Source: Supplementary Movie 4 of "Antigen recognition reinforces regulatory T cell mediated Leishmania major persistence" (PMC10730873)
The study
The authors use two-photon microscopy, in collagen gels and in the ear skin of living, anaesthetised mice, to study how effector and regulatory T cells behave around the parasite L. major, and whether recognising a parasite antigen matters. One such antigen is the parasite protein PEPCK.

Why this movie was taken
Foxp3-GFP mice were infected in the ear with dsRed L. major and left 60 days to heal. They were then injected in the footpad, away from the ear, and the ear was filmed 14 days later. Three panels, left to right: PBS; heat-killed wild-type L. major; heat-killed PEPCK-/- L. major, which lacks PEPCK. Green: Foxp3-GFP cells (regulatory T cells). Red: dsRed parasites. Blue: collagen (second harmonic signal). Each frame is a projection of 12 planes, 4 µm apart; methods give one stack every 15 s. Scale bar 100 µm. A title card comes first.

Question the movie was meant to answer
Do the number, position and movement of Foxp3-GFP cells at the old infection site differ between the three challenges?

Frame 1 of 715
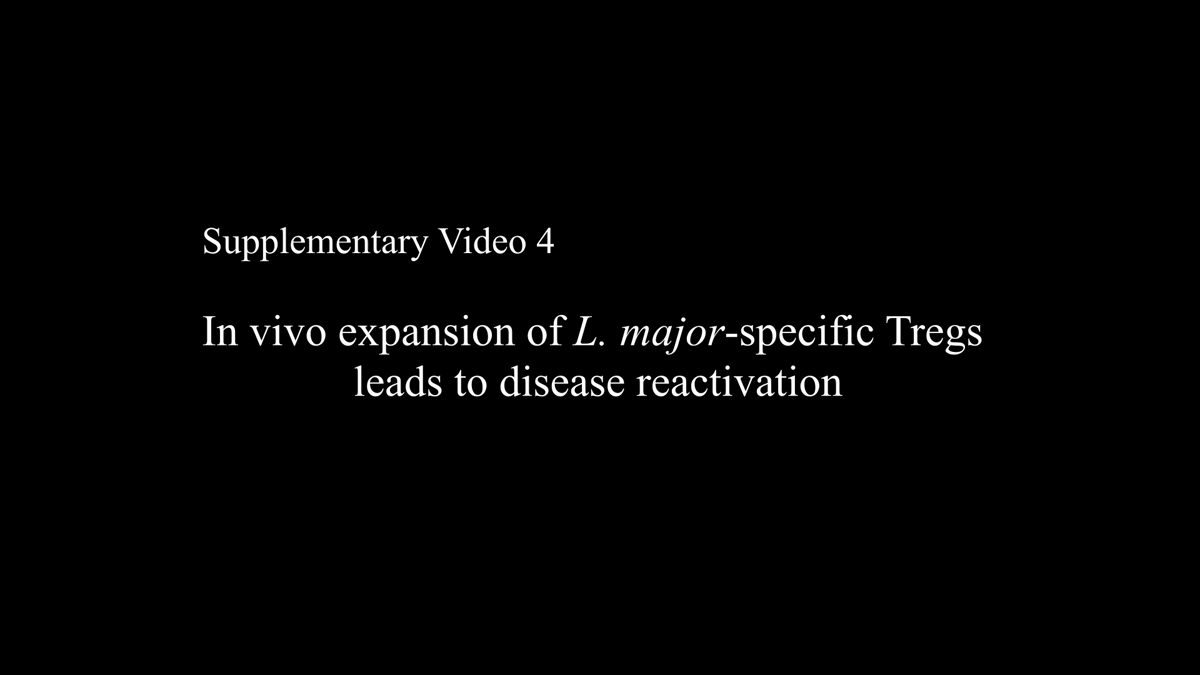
The system is healed mouse ear skin in which a small number of *L. major* probably persist inside macrophages and other phagocytes of the collagen-rich dermis. In other work on this infection, Th1 effector cells hold the parasites down by releasing IFN-γ, which drives infected macrophages to make nitric oxide. Foxp3+ regulatory T cells restrain that attack, partly through IL-10, which limits tissue damage but lets some parasites survive. Healing is therefore a balance that more regulatory cells could tip back toward parasite growth.

The experiment pushes on this balance from a distance. Heat-killed parasites in the footpad supply antigen without a new live infection, so T cells primed in the draining node could expand, circulate and enter the old ear lesion. PBS shows the resting state, and parasites lacking PEPCK test whether that one antigen is needed. Foxp3-GFP marks regulatory identity, not antigen specificity, so specificity must be inferred from the comparison; dsRed reports parasites, and second harmonic signal shows the collagen that cells move through.

No tissue is visible yet: this is a title card, stating the authors' conclusion that expanded *L. major*-specific Tregs reactivate disease. The state of the skin, and that claim, remain to be judged from the coming frames.

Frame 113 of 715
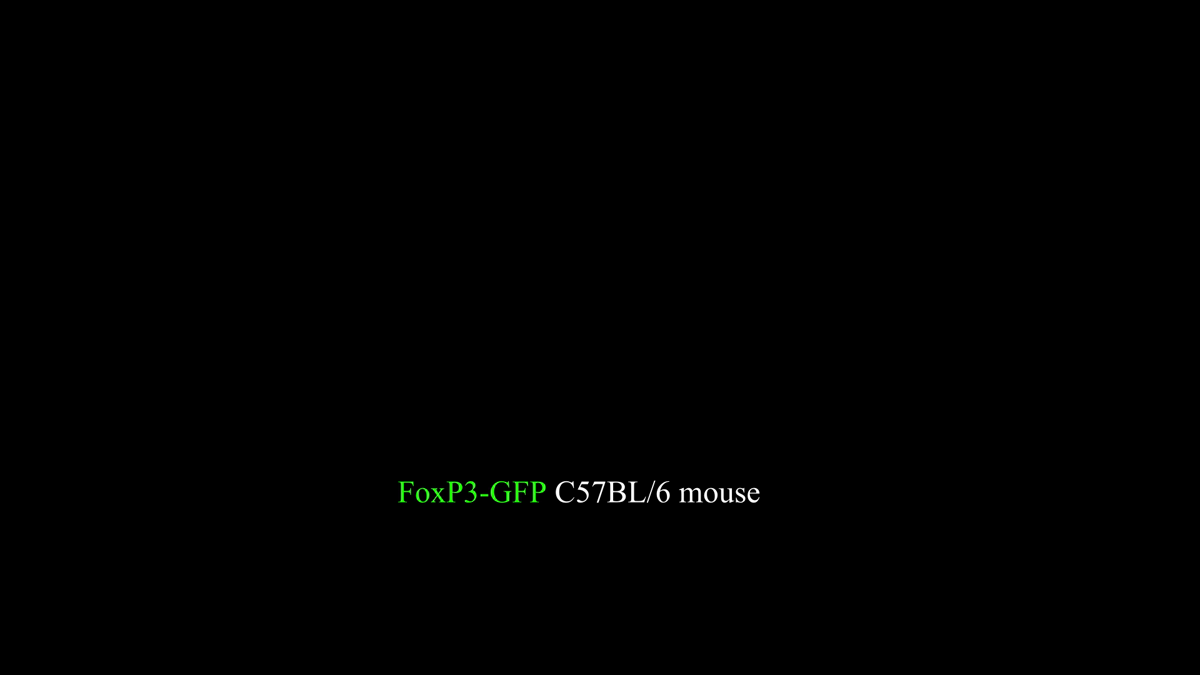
The host is now named, though no tissue is visible yet: this card identifies a Foxp3-GFP mouse on the C57BL/6 background. That strain matters because in other work C57BL/6 mice mount an IFN-γ-dominated Th1 response to *L. major* and usually heal, whereas BALB/c mice make more IL-4 and develop progressive disease. Any parasite regrowth here would therefore mean that established control had been lost, rather than never gained.

The reporter marks the animal's own Foxp3-expressing cells, so the labelled population should be mixed. Healthy mouse skin already holds resident regulatory T cells, many near hair follicles, and healed lesions can retain more. Some GFP-positive cells would therefore be expected even after PBS. Newly recruited cells, local division and retention could all raise that number, and GFP alone cannot separate them.

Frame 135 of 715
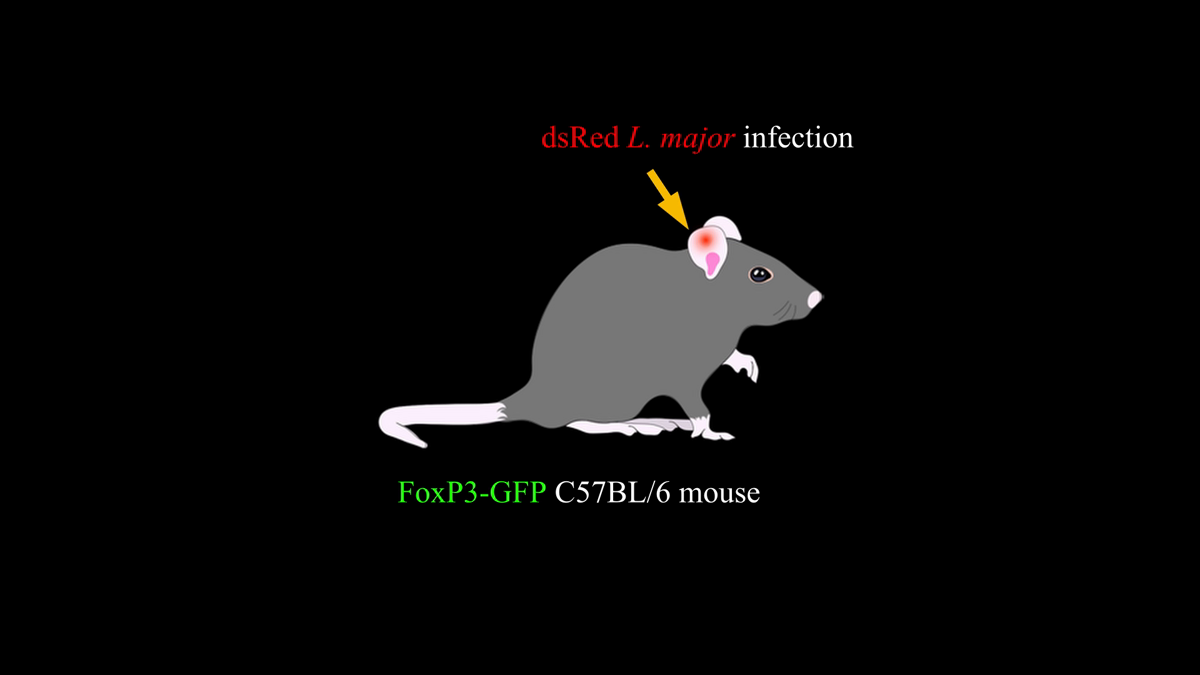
The ear dermis is where the infection begins, as this drawing shows by placing dsRed *L. major* in one ear; it is a plan of the experiment, and no living tissue has appeared yet. In other work, injected promastigotes are taken up first largely by neutrophils, then by monocytes and macrophages. There they become amastigotes and multiply inside acidic vacuoles until Th1 help arms the host cell to kill them.

Local infection also sets up local memory. Dendritic cells carry parasite antigen from the ear to its draining nodes near the jaw and neck, and some of the T cells primed there can remain in the healed skin. Because the parasites themselves carry dsRed, signal in the ear 74 days later would most likely come from descendants of this inoculum. It would show where parasites are, but brightness alone would not show whether they are dividing.

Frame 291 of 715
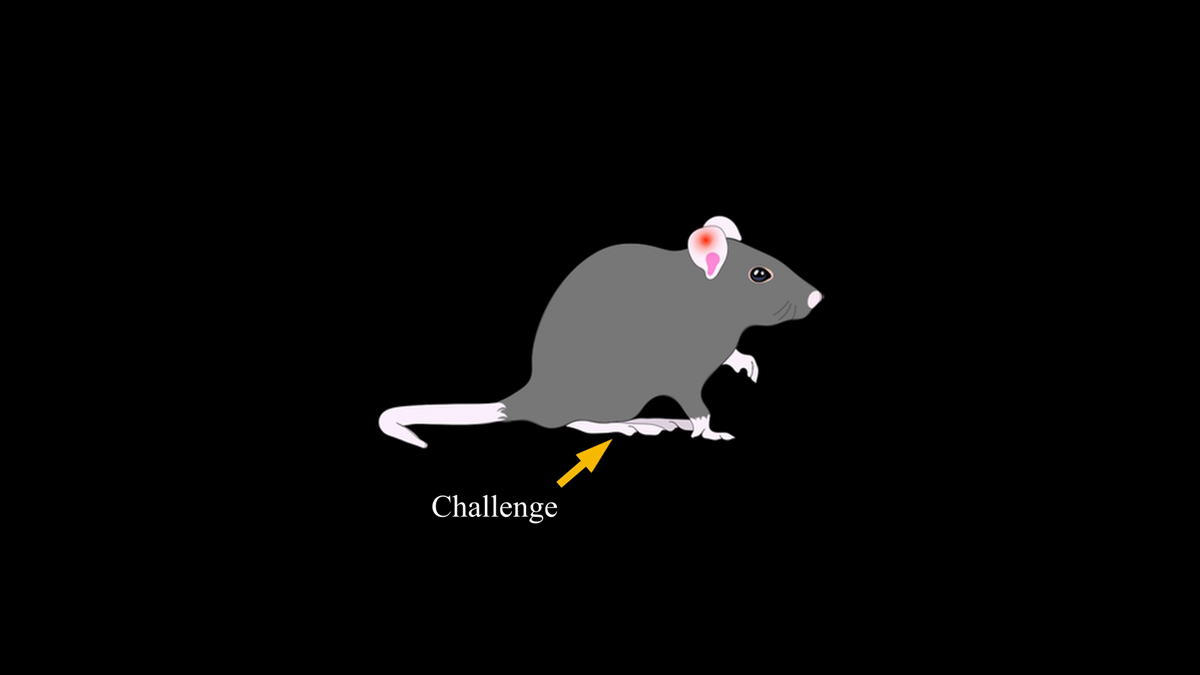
The mouse now passes from healing to recall: the plan allows 60 days after ear infection, then places the challenge in a hind footpad. In other work, C57BL/6 lesions have usually resolved by then, but the few parasites that persist keep the response switched on: short-lived effector T cells are continually renewed and circulate beside memory cells (PMC4256462). The spot still drawn in the ear marks the old site and does not measure its parasite load.

Footpad antigen drains mainly to the popliteal node, not the ear's own nodes. Dendritic cells there would probably present killed-parasite peptides to recirculating cells, both effector and regulatory. Dead parasites cannot multiply or migrate, so an effect in the ear would most likely be carried by T cells travelling in blood, although soluble antigen or cytokines could contribute. Which population expands probably depends on the antigen and on how much inflammation accompanies it.

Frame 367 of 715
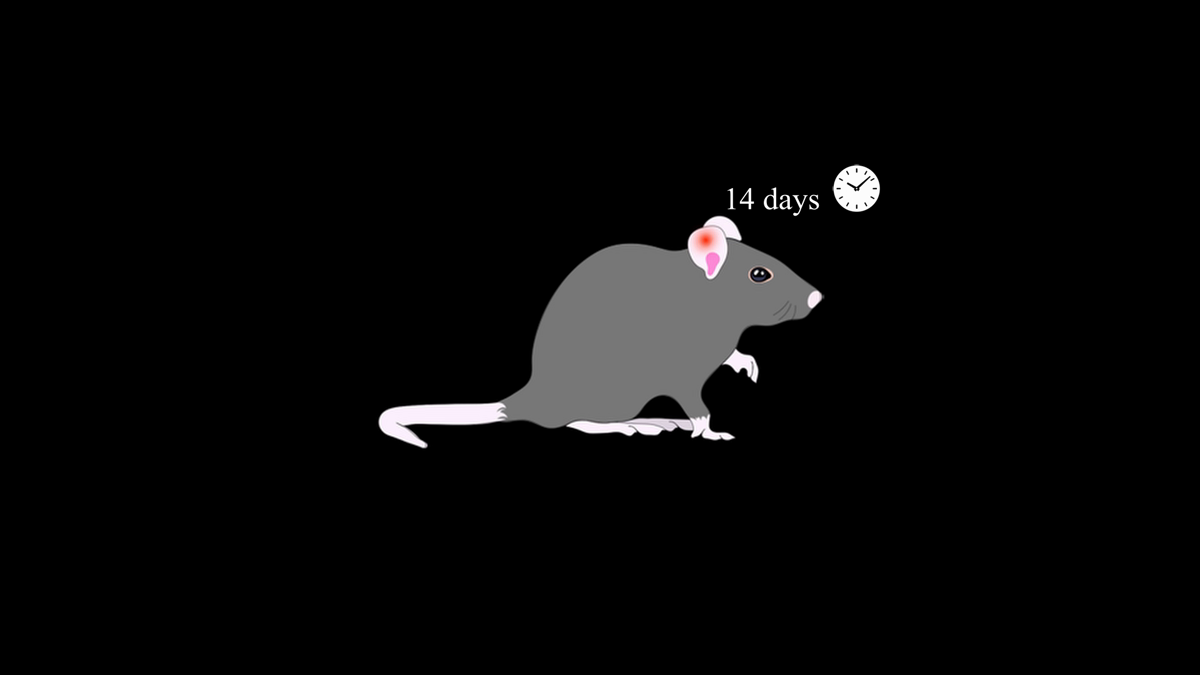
The recalled immune response now gets 14 days to act on the old ear lesion; this is still the drawn plan, so nothing about the tissue can be read yet. In other work, reactivated memory T cells begin dividing within a few days, peak at about a week and then contract. Day 14 should therefore show mainly cells that have settled in or been retained, rather than the first wave of arrivals.

Skin-draining nodes such as the popliteal typically imprint skin homing, including selectin ligands and receptors such as CCR4. Regulatory cells expanded from the footpad could thus leave blood vessels in the distant ear, and parasite antigen there might hold them. Two weeks would also allow surviving amastigotes several divisions if macrophage killing weakened. Because filming comes only at the end, it cannot show whether regulatory cells arrived before any parasite regrowth or followed it.

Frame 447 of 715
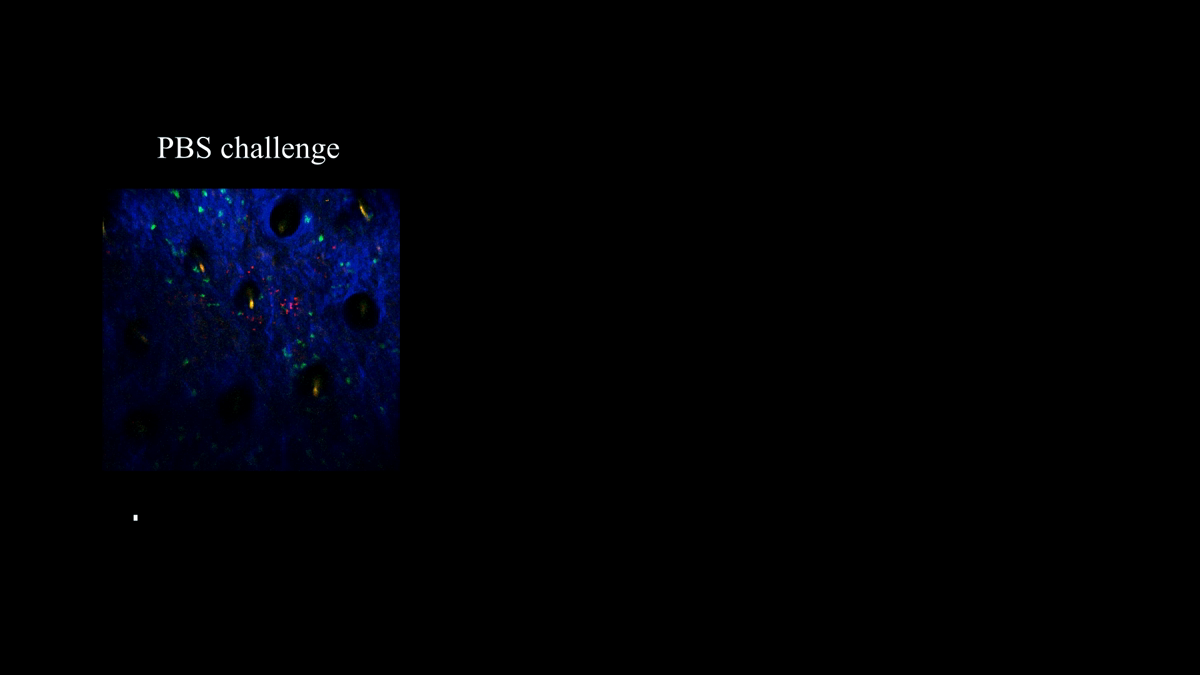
Healed skin still carries both sides of the balance: after PBS, the ear dermis holds a small focus of dsRed parasites together with a scattered population of Foxp3-GFP cells. Parasites have therefore persisted without an antigen challenge, supporting the earlier expectation. They sit as a loose cluster of small spots beside a hair follicle, as would be expected if amastigotes survive in a few neighbouring phagocytes, although the host cells are unlabelled.

The regulatory cells lie through the collagen, mostly around the focus and toward one side of the field, with few among the parasites themselves. They are probably a mix of skin residents and cells retained since infection. Follicles interrupt the collagen as dark openings; the elongated signals inside them, bright in both channels, are probably hair autofluorescence and should not be counted as cells or parasites.

This is the baseline for the two parasite challenges; one time point cannot yet show movement.

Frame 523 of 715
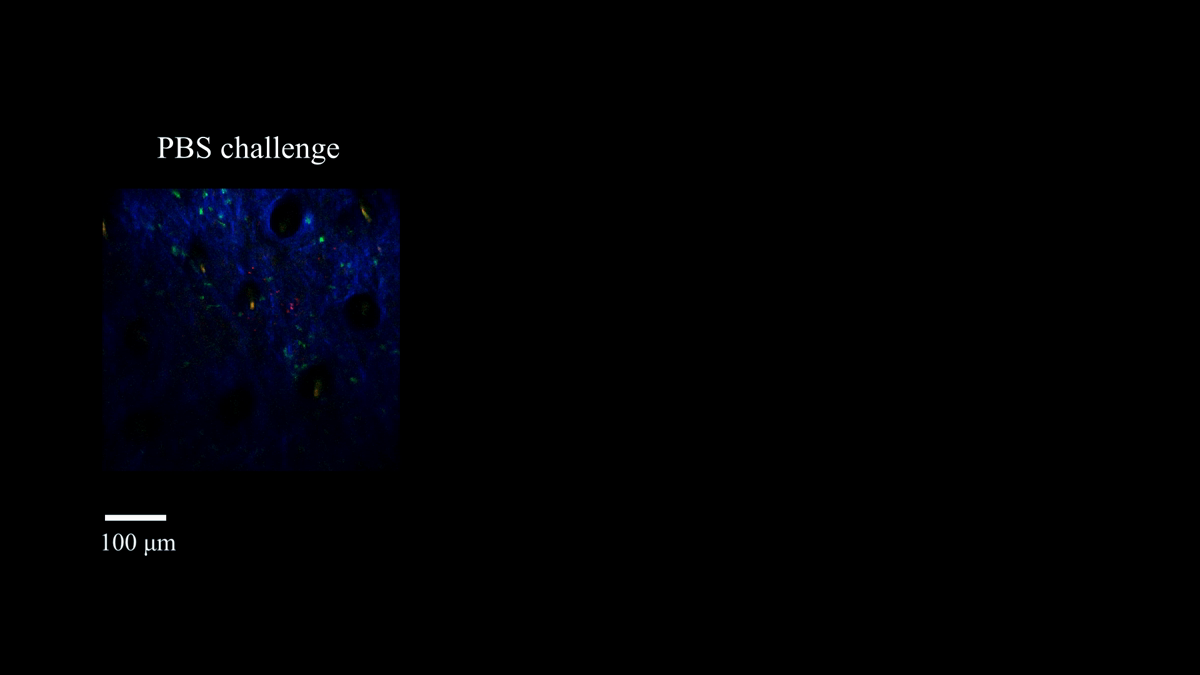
In the PBS-challenged ear, the regulatory T cells mostly hold their places, but one crawls out of the parasite focus. This Foxp3-GFP cell starts squeezed among the clustered dsRed spots, stretches out from their edge and ends roughly 30 µm from where it began, or about 2 µm per minute if distinct stacks are 15 s apart. Its visit ends without visible arrest on the parasites or any gathering of other cells there. It may be patrolling, or following a contact with an unlabelled antigen-presenting cell.

Most others, including those beside the large follicle, keep their positions; about 85% still have a cell within 6 µm after seven minutes. In other work on uninflamed skin, regulatory cells are also mostly immotile, with under a tenth moving at 2 µm per minute or more (PMC8143438).

The parasites stay put, consistent with non-motile amastigotes inside phagocytes. Fewer dsRed spots are easily seen by the end, but this is not evidence of killing: GFP and collagen fade with them, and because second harmonic signal does not bleach, a shared loss of excitation or focus is more likely.

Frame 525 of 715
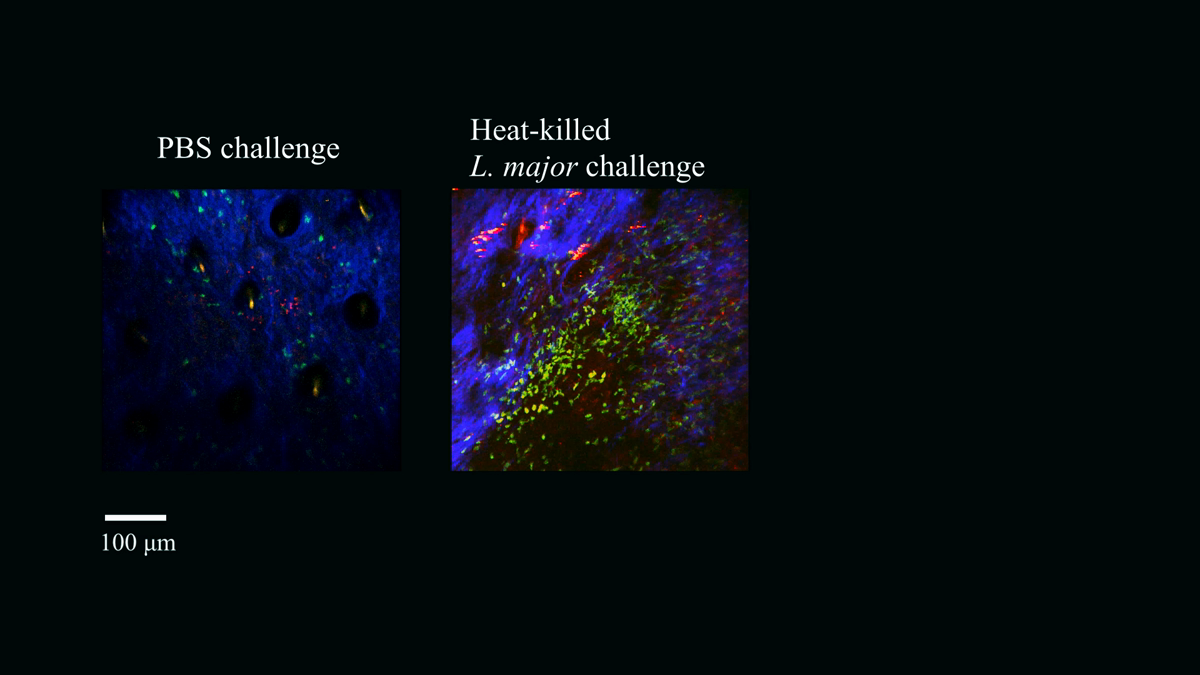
Regulatory T cells crowd the old infection site of the mouse challenged with heat-killed *L. major*: a few hundred Foxp3-GFP cells form a dense band, against a few dozen scattered cells after PBS. This is a different animal, so the contrast is between challenges, not an influx caught on film. It fits footpad-expanded cells homing to the ear, but local division or retention could contribute.

The band runs along and into a zone with little collagen signal, probably where an inflammatory infiltrate has displaced or degraded matrix, although a tilted ear could put non-collagenous tissue in the imaged planes. Toward the collagen-rich side, many cells lie along the fibres, as if guided by them.

The brightest dsRed-channel patches are larger than the PBS focus but lie mostly outside the band. They could be parasite-filled phagocytes, yet the follicle-associated signal is probably autofluorescence, so parasite regrowth is suggested, not proven. The PBS sequence has restarted, so its brighter parasites are not recovery.

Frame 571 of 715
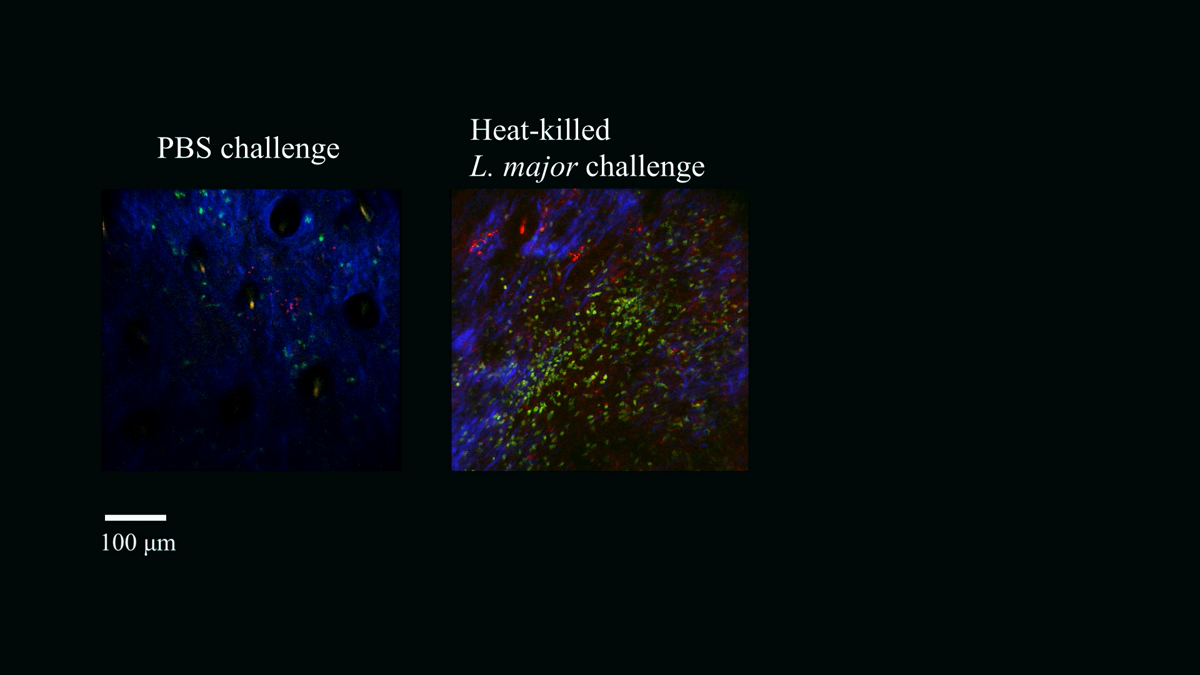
The regulatory T cells stay massed in the old lesion of the mouse challenged with heat-killed *L. major*: the Foxp3-GFP band keeps its place and outline, with no net advance toward the brightest dsRed patches. Individual cells shift and change outline inside it, but the crowding makes most hard to follow, while several bright cells in the collagen-poor zone hold their positions. Such behaviour fits cells retained by local antigen, chemokine or adhesion, probably searching short distances; the movie cannot say which.

Small dsRed spots are also scattered among the regulatory cells, so some parasites may lie close enough for local suppression of macrophage killing. Some cells carry signal in both channels; they could be spectral overlap or autofluorescent myeloid cells, so not every one is surely a Treg.

The broad dsRed patches now resolve into smaller spots, so my earlier size comparison with PBS was probably inflated by brightness and tissue motion. Collagen signal dims with both reporters, so the weaker signal does not show parasite killing or Treg loss.

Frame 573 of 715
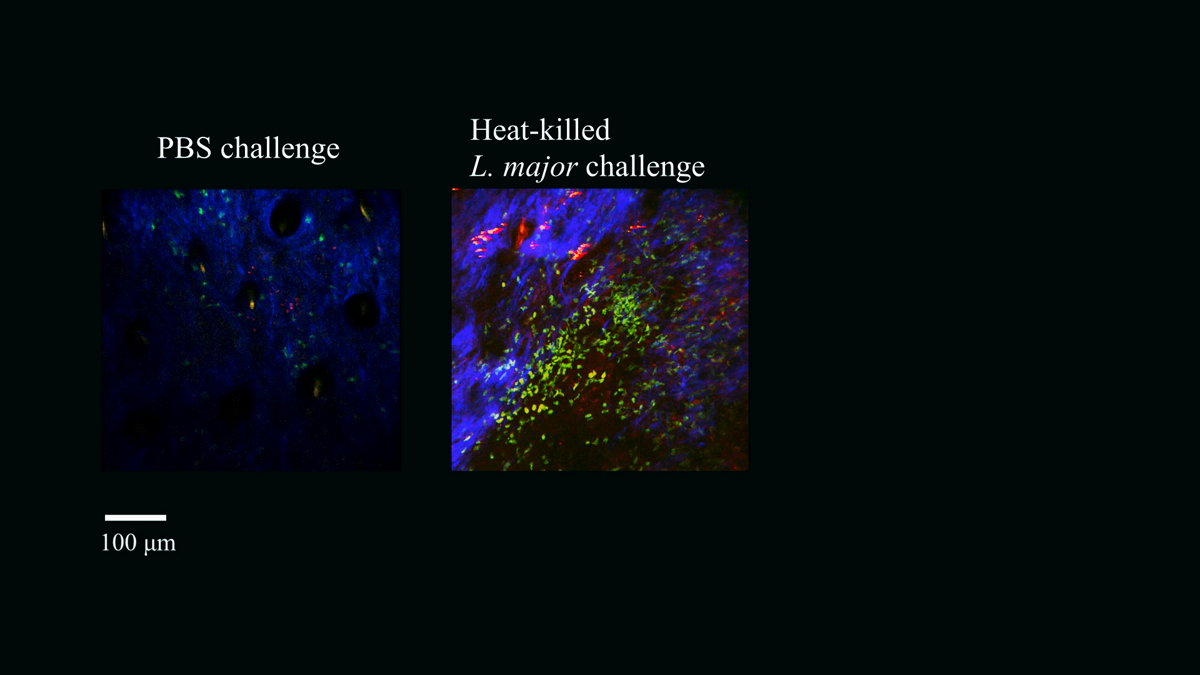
The regulatory T cells and parasites have not suddenly increased: the heat-killed *L. major* recording has restarted, and its opening images repeat. Foxp3-GFP, dsRed and collagen signals all brighten at once, whereas cell recruitment or parasite growth would take hours to days and would not raise second harmonic signal.

The restart sets the beginning of the recording beside its end, probably about 7 minutes apart if distinct stacks are 15 s apart. The Foxp3-GFP band occupies the same tissue at both times, and the bright pair in the collagen-poor zone returns to within a few µm, which supports a retained population. The band has not dispersed: its cells lie about 10 µm from their nearest neighbours at both times and differ only slightly in roundness.

More cells are visible in the collagen-poor zone at the end. Most faded in where they lay, while collagen rose within the band and fell beside the follicle, so a shift in depth explains them better than wandering.

The dsRed foci again look broad, with sideways smearing, so their apparent size still does not establish parasite regrowth.

